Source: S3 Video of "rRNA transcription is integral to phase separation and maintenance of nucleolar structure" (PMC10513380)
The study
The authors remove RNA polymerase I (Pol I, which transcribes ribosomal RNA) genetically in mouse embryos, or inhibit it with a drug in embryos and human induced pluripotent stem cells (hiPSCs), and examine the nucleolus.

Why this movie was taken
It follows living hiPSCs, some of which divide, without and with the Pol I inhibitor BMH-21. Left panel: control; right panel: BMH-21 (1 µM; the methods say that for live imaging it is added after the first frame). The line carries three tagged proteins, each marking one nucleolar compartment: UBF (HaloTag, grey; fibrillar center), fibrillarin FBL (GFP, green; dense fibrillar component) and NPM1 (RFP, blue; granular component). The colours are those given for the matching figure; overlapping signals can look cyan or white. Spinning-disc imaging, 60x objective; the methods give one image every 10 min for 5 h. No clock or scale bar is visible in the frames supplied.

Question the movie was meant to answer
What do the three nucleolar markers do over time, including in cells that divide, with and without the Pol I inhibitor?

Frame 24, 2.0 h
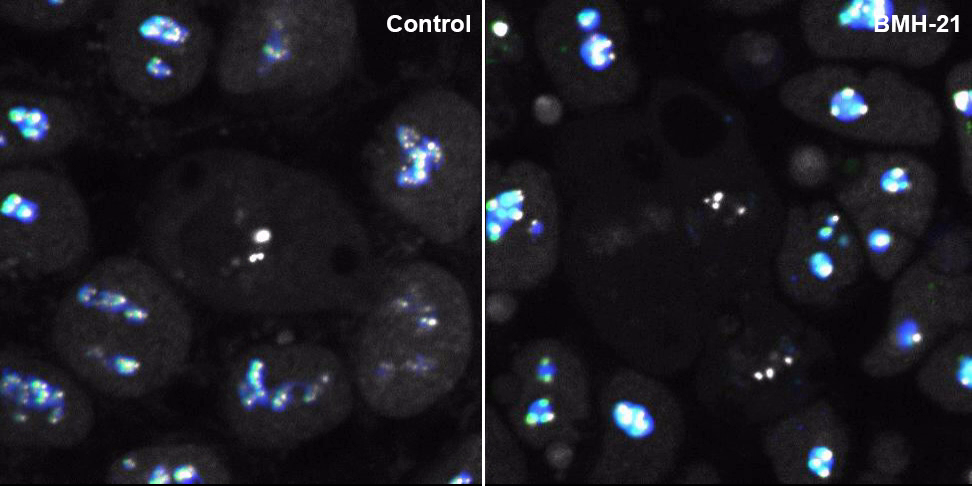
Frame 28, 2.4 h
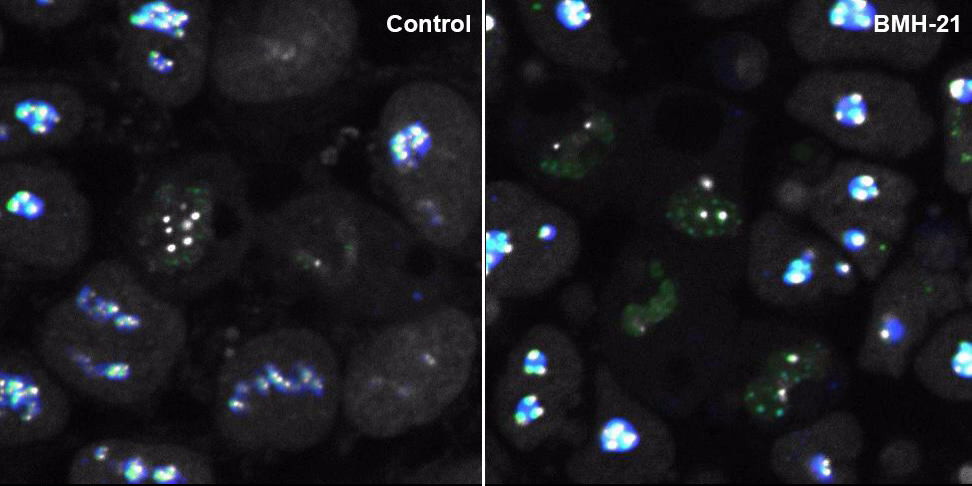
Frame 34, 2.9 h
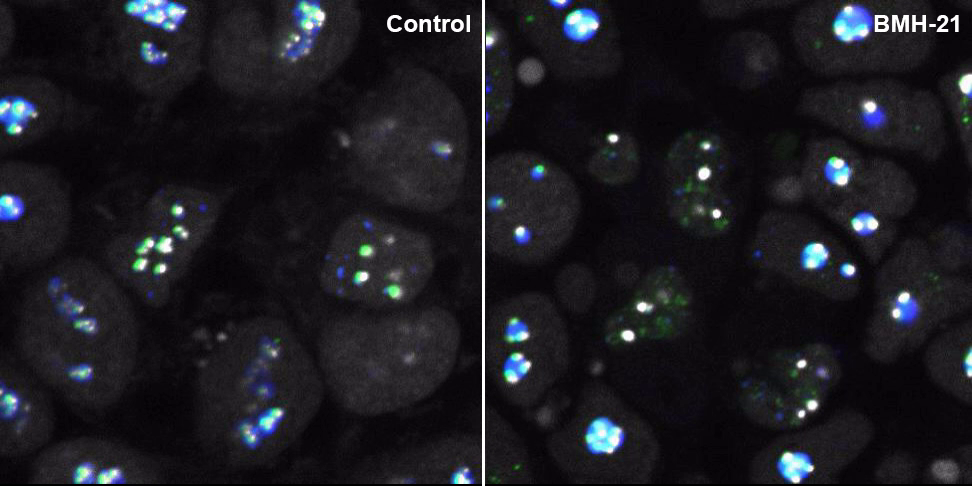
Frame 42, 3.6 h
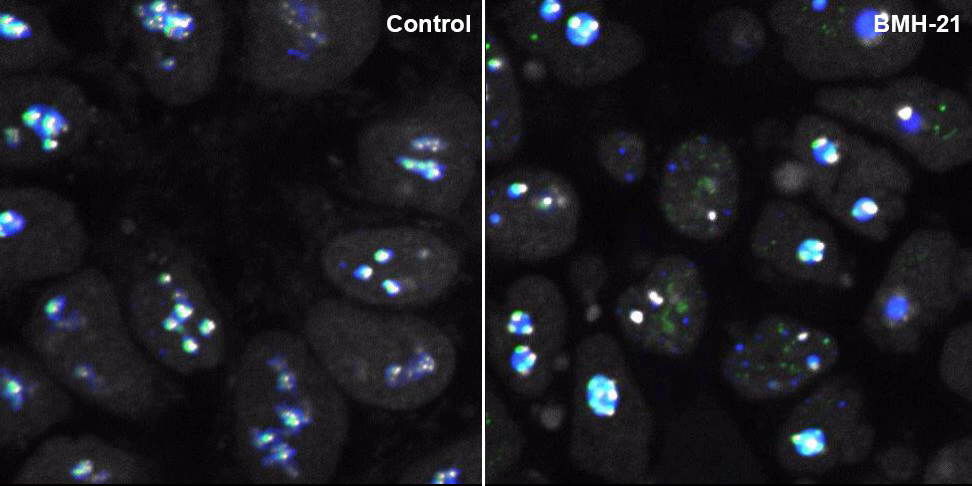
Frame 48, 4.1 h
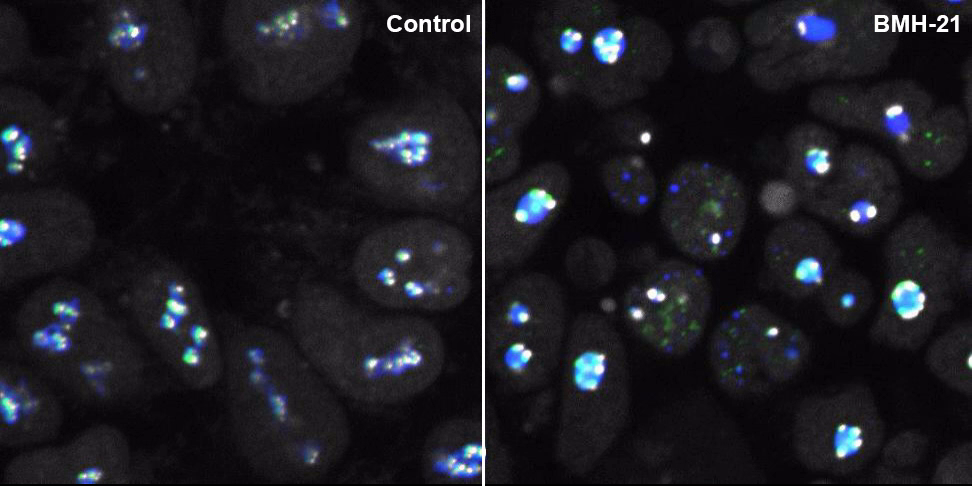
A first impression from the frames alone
Prenucleolar puncta differ in composition: mixed in a control daughter, mostly separate FBL and NPM1 bodies under the drug. Seen: puncta in one control daughter carry FBL and NPM1 together before becoming mostly NPM1. In drug daughters, most clearly the lower one at 3.6-4.1 h, FBL-only and NPM1-only puncta are interspersed in the same nucleus. Inference: RNA may hold FBL and NPM1 together in the intermediates themselves, so the defect could begin before delivery to rDNA.

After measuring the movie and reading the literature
Nucleolar droplets start partly mixed, then sort, despite inhibitor
In three of three measurable drug-treated daughter cells, as in one clearly resolved control daughter, the small bodies formed after division at first partly share fibrillarin and NPM1 and stop sharing them within about 10-20 minutes; with the RNA polymerase I inhibitor, fibrillarin then stays in scattered spots of its own.

Not testable here: RNA content of the bodies, residual Pol I activity, and bleed-through by single-colour controls. The sample is one control and two drug mothers.

When a human stem cell divides, its nucleolus dissolves and its proteins return to the daughters in small prenucleolar bodies that feed the ribosomal genes. The first reader proposed that these bodies are mixed (fibrillarin plus NPM1) in a control daughter but mostly separate when Pol I is blocked, so RNA may hold the proteins together.

The late picture is real in three of three measurable drug daughters: mixed puncta are 5/133, 1/115 and 1/103 punctum-frames over frames 36-48. One fragmented BMH-21 nucleus in S1 looks the same.

The contrast fails when stages are matched. At first appearance, overlap exceeds the shifted-image null in three of three drug daughters (peak correlation 0.68-0.84) and in both control daughters (0.58, 0.64), at about zero channel shift. It then disappears in all within a few 5-min time points. In fibrillarin foci of matched brightness, the NPM1/FBL ratio falls from 0.27, 0.48 and 0.30 to about zero in the drug daughters and from 0.68 to -0.30 in the resolved control daughter; shrinking and colour-blurring late nuclei does not recreate the overlap. The reader compared early control bodies with late drug bodies.

Against my reading: mixing is partial; many early drug puncta are already fibrillarin-only, and D1 and D3 look less mixed than control, so a modest drug effect remains possible. The second control daughter has too few foci (3 early) and shows no brightness-matched change. Late negative correlations depend on unmixing and are not used.

What visibly differs is destination. In control, fibrillarin collects at UBF sites and remaining bodies are NPM1-only; under BMH-21 fibrillarin stays in scattered foci. Undivided BMH-21 cells in S1 also form fibrillarin-only foci, so these foci are not specific to mitotic exit and may partly be a generic drug effect. My inference is that un-mixing happens without normal Pol I activity and transcription sets where fibrillarin goes; the mechanism is untested.

The paper reports the end state (Fig 4L) and Fig 4K shows some teal drug puncta, but composition over time is not described or plotted. Nearest opened papers: fibrillarin leaving before NPM1 in mitotic cytoplasmic foci (PMC3347620) and fibrillarin condensing apart from a GC protein without rDNA in Drosophila (PMC10571612). What remains new is the brief mixed stage under BMH-21 in three daughters: a small new case of known behaviour.

Every second frame is a duplicate and real frames are about 5 min apart, so the supplied 5 h clock should read about 2.5 h.

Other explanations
1. First reader: RNA holds FBL and NPM1 together, so drug intermediates are defective from the start. About 10% in strong form. Against: early overlap under drug in 3/3, and CR un-mixes too. For: D1 and D3 ratios (0.27, 0.30) are below CR (0.68), though few foci and faint NPM1. Needs pre-rRNA FISH; cannot be run here.
2. Generic drug-induced FBL foci superimposed on NPM1 bodies, as the source of late FBL-only spots: about 30%, compatible with the best explanation. For: undivided BMH-21 cells in S1 form FBL-only foci, 1 at 0 min to 15 at 245 min in one window, ratio near 0 from about 2 h. Against it alone: daughters carry FBL puncta from the first post-mitotic frames.
3. Early mixing is bleed-through or blur: about 10%. Against: brightness-matched and blur tests. Left open: 8-bit display and compression only, no single-colour control.
4. Late separation is channel offset or motion: under 5%; early frames overlap at about zero shift.

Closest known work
PMC3347620 (opened passages), nearest for the order of loss: in mitotic cytoplasmic nucleolus-derived foci fibrillarin falls first and B23/NPM1 is retained into G1. Differs: cytoplasmic foci, mouse cells, no inhibitor.
PMC10571612 (opened passages), nearest for the end state: Drosophila without rDNA form fibrillarin neocondensates while the GC protein Modulo disperses. Differs: no NPM1 bodies, no initial mixing.
PMC10513380 (source, opened): separate late puncta; no composition time course.
PMC12937983 (opened passages): nucleoplasmic FBL foci in ActD- or doxorubicin-treated p53-null cells; no mitosis.
PMC13743745 (opened passages): BMH-21 in interphase only, in the passages read.
Left as new: the brief partly mixed stage and its loss under BMH-21 in 3 daughters.
From memory, not verifiable here: PNB formation without Pol I transcription and fibrillarin-then-B23 release are classical results, so even this may be known.

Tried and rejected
Late negative correlation as exclusion: depends on unmixing. The 5 h clock: about 2.5 h. D4: too few puncta. S3 bystander strips: noisy, nuclei enter the strip, control strip also gave 0-6 detections. S1 foci counts before about 2 h are few, with negative ratios from nucleolar halos. D1 frame 30 and D2 frame 32 failed segmentation. Chroma blur or small nuclear size as the cause of early mixing: rejected.

